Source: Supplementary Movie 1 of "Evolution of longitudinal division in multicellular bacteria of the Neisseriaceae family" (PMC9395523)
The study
The authors compare the shape, growth and division of Neisseriaceae species, many of which live in the mouths of mammals. They use genome comparisons, electron microscopy, labelling of new cell wall, and live imaging, and ask how differences in form and division mode evolved.

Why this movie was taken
It is part of the basic description of live growth in four species, each filmed separately; this one is Neisseria elongata. No mutation or drug treatment is mentioned for this movie, and the exact strain is not stated. Cells from exponential phase were placed on an agarose pad made with BSTSY medium, under a coverslip, at 37 °C with 5% CO2. It is a single panel with no fluorescent marker; the methods give a 100x phase-contrast objective, and cells appear dark on a grey background. The printed clock runs from 00:00 to 00:52 over 27 frames, about 2 units per frame, most likely hours:minutes (so about 52 min). The length of the white scale bar is not stated.

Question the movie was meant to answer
How do individual N. elongata cells grow and divide over time, in what orientation, and what happens to the daughter cells?

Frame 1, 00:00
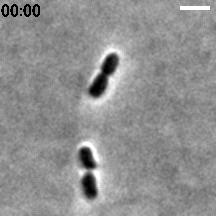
Neisseria elongata is a rod-shaped member of a family better known for cocci, and these cells, taken from exponential phase, are growing on a nutrient pad at 37 °C with 5% CO2. In rod-shaped bacteria generally, MreB-directed synthesis inserts peptidoglycan along the side wall to lengthen the cell. An FtsZ-organised divisome then builds a septum across the middle, while hydrolases split the shared wall and the outer membrane folds in to cap the new poles. None of these proteins is labelled here. Phase contrast reports only the dense cell bodies, so growth and division must be read from length, constriction and separation. The movie asks where the next septa form relative to the long axis, and whether daughters stay attached.

Both groups are already late in a division cycle, or just past it. In one, two short rods remain joined end to end through a deep, still-dark waist, so constriction is well advanced, although cytoplasmic closure cannot be judged at this resolution. In the other, a pale gap divides the two rods and their axes are slightly offset, suggesting that septation is finished and the sisters are held, if at all, by a residual polar contact. Both arrangements fit transverse division, perpendicular to the long axis.

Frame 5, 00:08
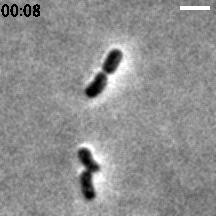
The upper pair is finishing its division while both sisters keep elongating. Its dark waist has narrowed to a thin pale notch between two rounded new poles, and the pair is about 15% longer end to end, with a slight bend at the junction. The septum is therefore probably complete and its wall being split, though a fine envelope link could remain. The daughters grow on without an obvious pause, consistent with side-wall synthesis continuing through separation.

The lower sisters instead slip out of line. The end-to-end span hardly changes, but one rod tilts and its new pole slides sideways past its sister's, most clearly after about 00:04, leaving that pole jutting out beside the junction. The closed gap is contact or overlap, not renewed continuity. Elongation between ends held by friction or adhesion to the pad probably buckles the pair around an off-centre contact; an uneven residual wall link or pili could contribute. No new septum is evident yet.

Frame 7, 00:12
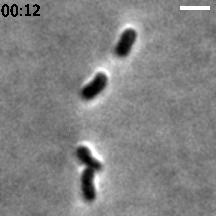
The upper sisters complete cell separation: the last wall or outer-membrane link that might have joined them at 00:08 has given way by 00:10. Two smooth, rounded poles now face each other across open pad, so this division was transverse and produced two free rods. The break was abrupt. One sister moved mostly along the pair's axis while the other stayed nearly in place, and the gap opened by over half a cell length within about 2 min, then widened more slowly to most of a cell length. Elongation is far too slow to explain that. Hydrolases probably released the junction, and then stored strain, type IV pilus pulling (N. elongata is known to make these pili) or liquid flow carried the sister away; the movie cannot tell which.

The lower sisters stay in contact. The tilted rod swings further across its partner's end, making the elbow sharper, which fits continued growth under adhesion. Thus septation and dispersal are separable steps here.

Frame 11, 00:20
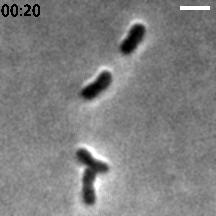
All four rods are now in the elongation phase of a new cycle: the two freed sisters each lengthen by roughly a fifth in about 8 min while their width hardly changes. That fits wall insertion along the sides and, if sustained, implies length doubling in roughly 30 min. The gap between these sisters stays nearly constant, so the force that parted them was brief. This favours released strain or a short displacement over sustained pilus-driven crawling, without excluding pili.

The attached sisters also lengthen. The tilted rod swings further, and its new pole now projects well past its partner, whose end abuts its flank to make a lopsided T. Growth against a persistent adhesive contact probably drives this, although an off-centre wall link remains possible.

The lower attached rod is the first to constrict: between 00:16 and 00:20 its midcell narrows clearly and pales, so a transverse septum is probably starting while the rod still grows. The freed rods show only shallow midcell indentations, roughly a tenth of their width, which focus or the curvature of the rods could produce.

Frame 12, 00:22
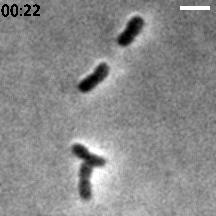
The cells made no resolvable progress through the cycle in these 2 min. All four rods shift the same way, so most of this motion is drift of the field rather than crawling. At the growth rate estimated earlier, each rod should gain only about 4-5% in length. The freed rods lengthen by about 2-3%, which is within the scatter between frames, so this interval neither confirms nor contradicts a change in side-wall synthesis.

The freed sisters keep their spacing and alignment, which again suggests that nothing is still pulling or pushing them apart. The attached sisters hold their lopsided T, so the contact persists through this interval.

The shallow indentation in the uppermost rod is slightly smoother, making it weaker evidence for a new constriction; a focus change or simple curvature of the rod could explain it. The lower attached rod keeps its midcell waist, with a paler band across it, so it remains the best candidate for an early transverse septum, though the waist has not measurably deepened.

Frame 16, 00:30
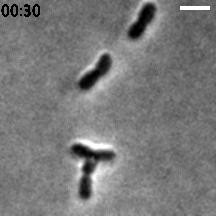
All four rods are now well into the next division round while still elongating. The two freed rods lengthen by roughly 17-21% in 8 min, the same pace as before, which implies doubling in about 30-35 min; overlap makes the attached rods harder to measure. The lower attached rod leads: its waist deepens steadily into a tight midcell junction, confirming a transverse constriction, although septal closure cannot be judged. The freed sisters follow together, their waists narrowing to about three-quarters of full width by 00:30, which strengthens the constriction reading I had downgraded at 00:22. In the tilted rod, a midcell notch fits constriction, but bending and its partner's contact confuse the outline. An FtsZ-directed divisome is probably building septa while wall insertion elsewhere continues, so constriction overlaps with elongation rather than following it.

The attached pair stays joined as the T becomes more symmetrical, so a new division can begin before sisters disperse. The freed sisters' gap widens slowly by about a seventh, so they are not fully static; pad deformation, flow or pili could contribute.

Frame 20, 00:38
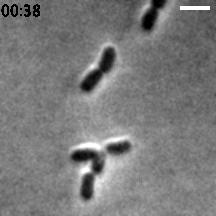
The tilted rod completes a full division: its ambiguous notch at 00:30 is now confirmed as a transverse midcell constriction. The rod straightens by 00:34, and its waist sharpens at 00:36. By 00:38 its daughters have parted abruptly, leaving a gap of about a third of a cell length. Wall hydrolases probably severed the last link, releasing strain stored by growth against neighbours; pilus pulling remains possible.

In the same 2 min the short daughter nearest the junction swings sideways and stays against one of the new cells, while its link to its own sister becomes a narrow, offset contact. That coupled motion favours mechanical release within the cluster. This stem rod constricted first but had not clearly separated when the tilted rod did, so separation timing does not simply follow constriction.

The two freed rods also deepen their waists. The fully visible one lengthens by roughly 15–20% and now resembles paired daughters with rounded new poles, though a fine envelope link may persist.

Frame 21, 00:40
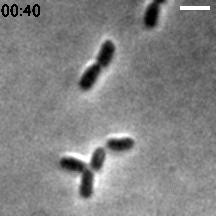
The lower cluster rearranges within one 2-min interval, far faster than growth could move it. One daughter of the divided tilted rod leaves its seat across the end of the stem cell and slides down along it by over half a cell length. Its inner pole now touches the lower stem daughter. Its own sister stays almost in place, so the gap between the two grows to about one and a third cell lengths.

The stem sisters now lie side-offset at their new poles with a pale line between them, so they have probably separated too. Their release in or just before this interval could have freed a second store of strain and pushed the neighbouring rod off its seat. Type IV pilus retraction, which could pull the rod into its new contact, remains an alternative; the movie does not decide between them. The upper stem sister shows its full length but is paler, probably lifted or tilted out of focus. Its "short" look at 00:38 was therefore likely overlap and tilt, not unequal division.

The fully visible upper pair straightens slightly but stays in contact at its waist.

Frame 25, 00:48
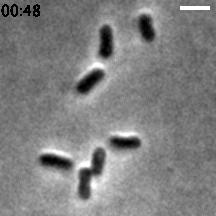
Both upper rods complete their transverse divisions, though not together. The uppermost pair has parted by 00:42, leaving its remaining visible daughter with a free rounded pole. That daughter then swings to the opposite tilt by 00:44. The middle pair hinges at its narrowing contact until 00:46, then springs apart by 00:48 across nearly half a cell length, both sisters rotating. Slow constriction and bending before sudden displacement fit growth loading a last envelope link until hydrolases or strain break it.

The new daughters keep lengthening, mostly by about 10–20% in 8 min, so side-wall synthesis probably resumes without a long pause.

In the lower cluster, the rod that slid down the stem loses its new contact by about 00:44 and then creeps outward more slowly. Growth of the stem cell could have pushed it only while they touched; the later creep needs another cause, such as pad deformation, drift or type IV pili. The stem sisters stay in contact, their new poles sliding further past each other as both elongate, repeating the earlier slip between attached sisters.

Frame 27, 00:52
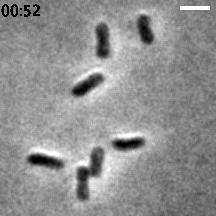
The rods keep elongating and dispersing in these 4 min, with no completed division. Most lengthen by about 4-10% with little change in width, consistent with continued side-wall synthesis. The lower stem daughter narrows faintly at midcell, about 12 min after its probable separation and about 20 min after a pale line first crossed its mother's waist. Its mother rod showed a clear constriction no sooner than 16-20 min after its own separation, so an early septum here is possible but not certain; all cells are paler now and focus may contribute.

The stem sisters still touch, their new poles sliding further past each other as both grow. By contrast, the rod that left them retreats across open pad, widening its gap by roughly 40%, while its own sister drifts the opposite way. Growth cannot push without contact, so pad deformation, flow or type IV pili remain the candidates. The newly parted middle sisters also move slightly farther apart, so slow spreading is not peculiar to one rod.

Overall, N. elongata here elongates, constricts transversely at midcell and forms two rods that either spring apart or linger in sliding contact, rather than building chains.

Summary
*Neisseria elongata* multiplies here as a rod that lengthens at nearly constant width, constricts across midcell and releases two similar daughters. Four rods in two pairs at 00:00 become eight by 00:48, with one presumably outside the field. The upper sisters finish an earlier division and part by 00:10. All four rods then elongate; the middle one nearly doubles in length between 00:12 and 00:40, a doubling time of about 30 min. The stem rod's waist is clear by about 00:20 and the others by about 00:30, and separation follows at about 00:38 (tilted rod), 00:40 (stem rod, probably), 00:42 (uppermost) and 00:48 (middle). The upper sisters thus take about 32 and 38 min from one separation to the next, close to the doubling time. Constriction overlaps with elongation. Daughters keep lengthening afterwards.

The likely machinery is unlabelled here. In *N. elongata* itself, deleting the *mreBCD-pbpX-rodA* elongation genes turns rods into cocci, and YacF (ZapD) appears to coordinate elongation with division (PMC4498754). An FtsZ-directed septum and hydrolases that split it are inferred from other bacteria. Septation and dispersal are distinct: some sisters spring apart, whereas the lower pair slides into a T by 00:30 and its stem daughters still touch at 00:52.

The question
The movie answers the question clearly for orientation and partly for daughter fate. Cells elongate along one axis, and every resolved constriction lies across it near midcell. Two consecutive rounds in the upper lineage (00:00–00:10, then 00:30–00:48) use the same orientation, with no sign of longitudinal or alternating division planes. Daughters become individual rods: freed sisters at 00:12 and the scattered rods at 00:52 show this, while 00:30 and 00:52 show sisters remaining in contact without forming an aligned chain. Phase contrast cannot show when cytoplasm closes or the last wall link breaks, where new wall is inserted, or what moves the cells. Four starting cells also cannot represent the species.

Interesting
1. Sisters move apart in jumps, by 00:10, 00:38, 00:42 and 00:48, but only after gradual constriction, which in the middle rod deepens steadily from about 00:30 to 00:46. A survey that included *N. sicca* found gradual constriction and no millisecond mechanical snapping among Proteobacteria (PMC4999543). The jump may therefore be the displacement of a loaded pair once hydrolases release the last link, rather than fracture of the wall itself. The abruptness is well supported at 2-min sampling, the cause uncertain. Millisecond imaging, with amidase mutants, could test it; viable mutants should stay linked.

2. Some rods travel after parting: one slides along the stem at 00:40, then crosses open pad by 00:52, and other freed sisters also creep apart. *N. elongata* makes type IV pili (PMC3120873), preferentially at its poles (PMC4498754), so retraction could help cells spread. Gonococci, however, crawl with pili at roughly 0.5–1.5 µm per second (PMC3691265), far faster than this slow creep, so flow or pad deformation fits at least as well. Confidence is low. Compare *pilT* and *pilE* mutants alongside tracer beads.

3. The stem rod's waist led from about 00:20 and a pale line crossed it by 00:32, but the tilted rod separated first, by 00:38. Constriction and final splitting may therefore be timed separately, or contact may delay release. Confidence is moderate in the order and low in the cause, because overlap hides the junction. Label FtsZ, new wall and membrane in isolated and touching cells.

